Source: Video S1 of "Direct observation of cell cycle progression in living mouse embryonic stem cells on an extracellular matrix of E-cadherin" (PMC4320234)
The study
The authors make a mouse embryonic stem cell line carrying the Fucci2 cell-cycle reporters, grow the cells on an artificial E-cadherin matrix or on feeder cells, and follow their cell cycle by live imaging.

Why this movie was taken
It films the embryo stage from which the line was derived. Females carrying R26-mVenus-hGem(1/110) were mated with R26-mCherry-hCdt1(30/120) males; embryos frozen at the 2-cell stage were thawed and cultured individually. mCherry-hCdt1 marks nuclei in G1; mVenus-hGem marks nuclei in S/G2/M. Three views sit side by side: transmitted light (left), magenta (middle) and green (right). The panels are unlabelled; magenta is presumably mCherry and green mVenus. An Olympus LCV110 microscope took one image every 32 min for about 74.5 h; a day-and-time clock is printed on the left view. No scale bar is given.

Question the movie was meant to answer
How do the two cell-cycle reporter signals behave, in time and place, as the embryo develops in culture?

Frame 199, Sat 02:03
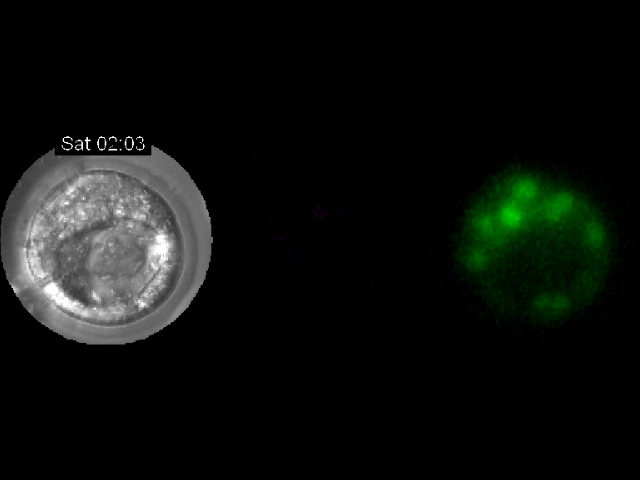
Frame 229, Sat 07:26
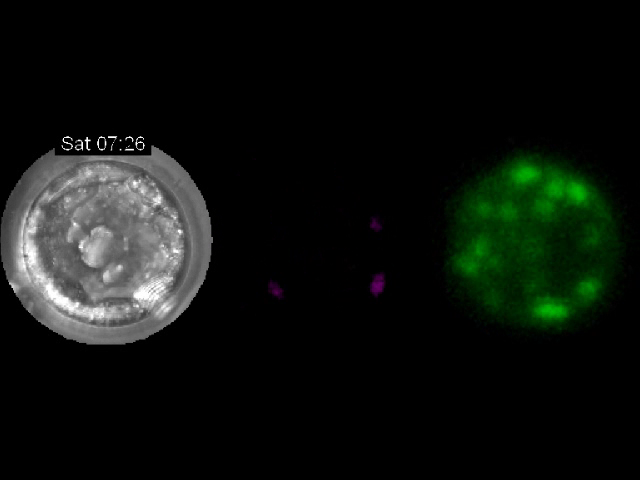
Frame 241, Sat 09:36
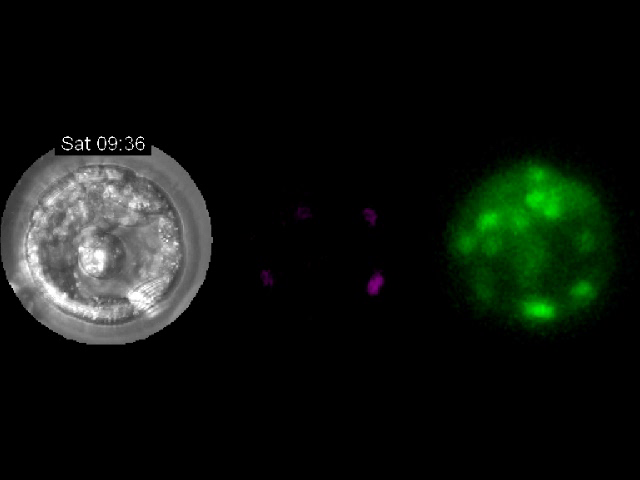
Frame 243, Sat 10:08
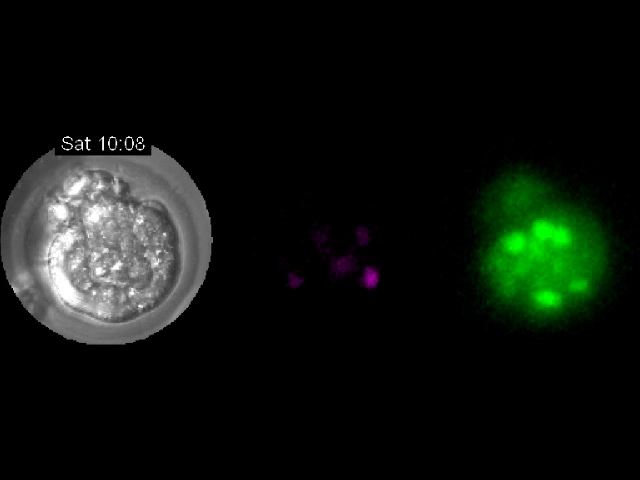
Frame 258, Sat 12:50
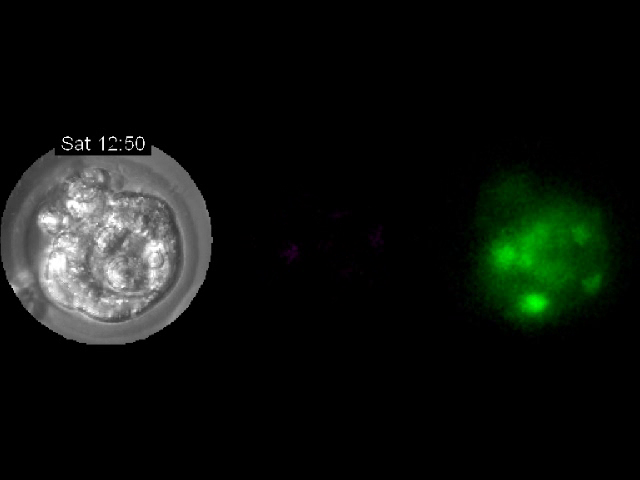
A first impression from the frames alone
One trophectoderm position may show almost a complete reporter cycle: mVenus, mitosis, mCherry, then mVenus again. Seen: a faint rim mVenus nucleus is present by Sat 02:03. It brightens, stays through the collapse and is still bright at Sat 12:50. The notes record it becoming haze at 13:22, followed by a small bulge. An mCherry nucleus strengthens at nearly the same place from about 16:37, is prominent at 18:14-20:23, and mVenus appears over it by 20:56-21:28. Inference: if this is one lineage, S/G2 lasted roughly 11 h and the post-mitotic interval before visible mVenus roughly 7-8 h. G1 would then be far longer than at the 8-cell stage. This would be the closest the movie comes to real alternation in one lineage, which the summary said was not shown. Caveat: the nuclei are matched by position across a collapsing embryo, and the early mVenus patch sometimes looks two-lobed.

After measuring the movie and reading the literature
One blastocyst wall site shows cell-cycle reporter alternation
At one place in the wall of one mouse blastocyst, a green patch lasting about 12 hours bursts through its cell as in division, and 3 to 4 hours later a probable daughter nucleus appears in magenta and then turns green.

In a Fucci2 embryo a cell should be green with mVenus through S, G2 and M, lose green at division, and turn magenta only if G1 lasts long enough. The first reader proposed that one site in the blastocyst wall shows nearly this whole order. The pixels support the sequence at 1 site in 1 embryo. That both halves belong to one lineage is inferred, and could not be tested without a constitutive nuclear marker.

What went against it: of 13 usable mCherry tracks, only this one hands over to green, and it does so only if nuclei are linked by brightness as well as distance; distance alone gives 0 of 13. A nearby magenta nucleus may merge with it. No nuclear signal bridges about three hours after division. A weak green neighbour on the left dimmed at about the time of division and could be the parent. At lower right, magenta and green rise together for hours, so overlapping or double-positive nuclei occur.

What supports it: the green patch is separable from about Sat 01:30 and brightens for hours. It has two lobes at first and one later, so one or two nuclei remain open. Between 12:50 and 13:22 its peak halves while its area grows 2.6-fold with the signal kept; one time point later it is gone. This is what nuclear envelope breakdown and geminin-probe destruction should look like, and not defocus. A bulge then persists at the site. Magenta becomes clear there at 17:09, peaks at 19:18 and falls to 15 as mVenus rises from background, while rim controls stay lower. The transmitted image moves by nearly the same amount at the two steps where distance-only linking fails, which favours a single nucleus. I put one lineage at about 68%.

Green lasted at least 11.9 h, and green returned about 5-7.5 h after division. The claim that this G1 far exceeds the 8-cell one is not supported: mCherry is seen there too, and mVenus is back after about 4-5 h. The cause of the G1 length is untested, in a thawed and collapsing embryo.

The source paper does not report this; its text and all its figures concern ES cells apart from citing the movie. Its other movies hold no embryo. Outer-cell cycles of about 11.4 h are published, and two-colour overlap at G1/S is expected of this reporter. What remains is a single phase-resolved example of ordinary Fucci2 alternation. Two cited Fucci papers that might already show it could not be read.

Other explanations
1. The mCherry nucleus came from another dark neighbour (about 28%). For: a weak left-rim mVenus nucleus at (292,72) dims from 113 to about 68 over frames 255-258, about 20 px from the later mCherry site. Against: the bulge persists at the mitotic site.

2. The early patch was two nuclei (about 40%, compatible with the best reading). For: two lobes at most frames 199-217. Against: narrowing to one peak as signal rises. If two, all signal went within the same interval, but the 12 h age and the parent are shared.

3. Focus shift or death instead of mitosis (about 8%). Against: area grew 2.6-fold with signal kept before loss; the right-hand rim nucleus stayed bright (98, 105, 117 at 258, 261, 263).

4. Two different nuclei overlapping during the handover (about 18%). For: distance-only linking breaks the track; (286,110) is close by; overlap occurs at lower right. Against: reciprocal intensities on a path that follows tissue motion.

5. Stress from thawing, light or collapse lengthened G1. Untested; it would alter the meaning, not the sequence.

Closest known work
Nearest opened: PMC4820631 (passages), tracked mouse embryos, mean sixth-cleavage cycle 681 min (11.4 h) in control outside cells, n=142. Same: outer blastocyst cells, cycle timing. Differs: no phase reporter. Left as new: one phase-resolved outer-cell sequence (mVenus at least 11.9 h, division, mCherry, mVenus).
PMC10958192 (opened, passages): Fucci2 is Fucci(SA)2, which highlights G1-to-S, with a double-positive class. Same: two-colour overlap. Differs: HeLa cells.
PMC6892278 (opened, passages): in toto division and lineage maps to 32 cells. Differs: no phase reporter.
PMC4320234 (source, opened): holds the movie, not the measurement.
Not read: Abe 2013 and Sakaue-Sawano 2013, cited by the source and not returned by searches 24 and 25. From memory of their topics they may already contain this; that is a lead only.

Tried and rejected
Focus shift as cause of mVenus loss: rejected. Held frames: handled. Clipping: only the 243-258 plateau. General green haze as the mVenus return: unlikely from rim controls. Distance-only tracking: tried, breaks the handover. Other handovers: none passed (0 of the other 12 tracks). G1 'far longer than at the 8-cell stage': tested at embryo level, not supported. Mother's birth at frames 179-197: a bright neighbour goes diffuse at about 191-194 before the two-lobed patch appears, link not made. Lower-right cell as second example: daughters not separable.

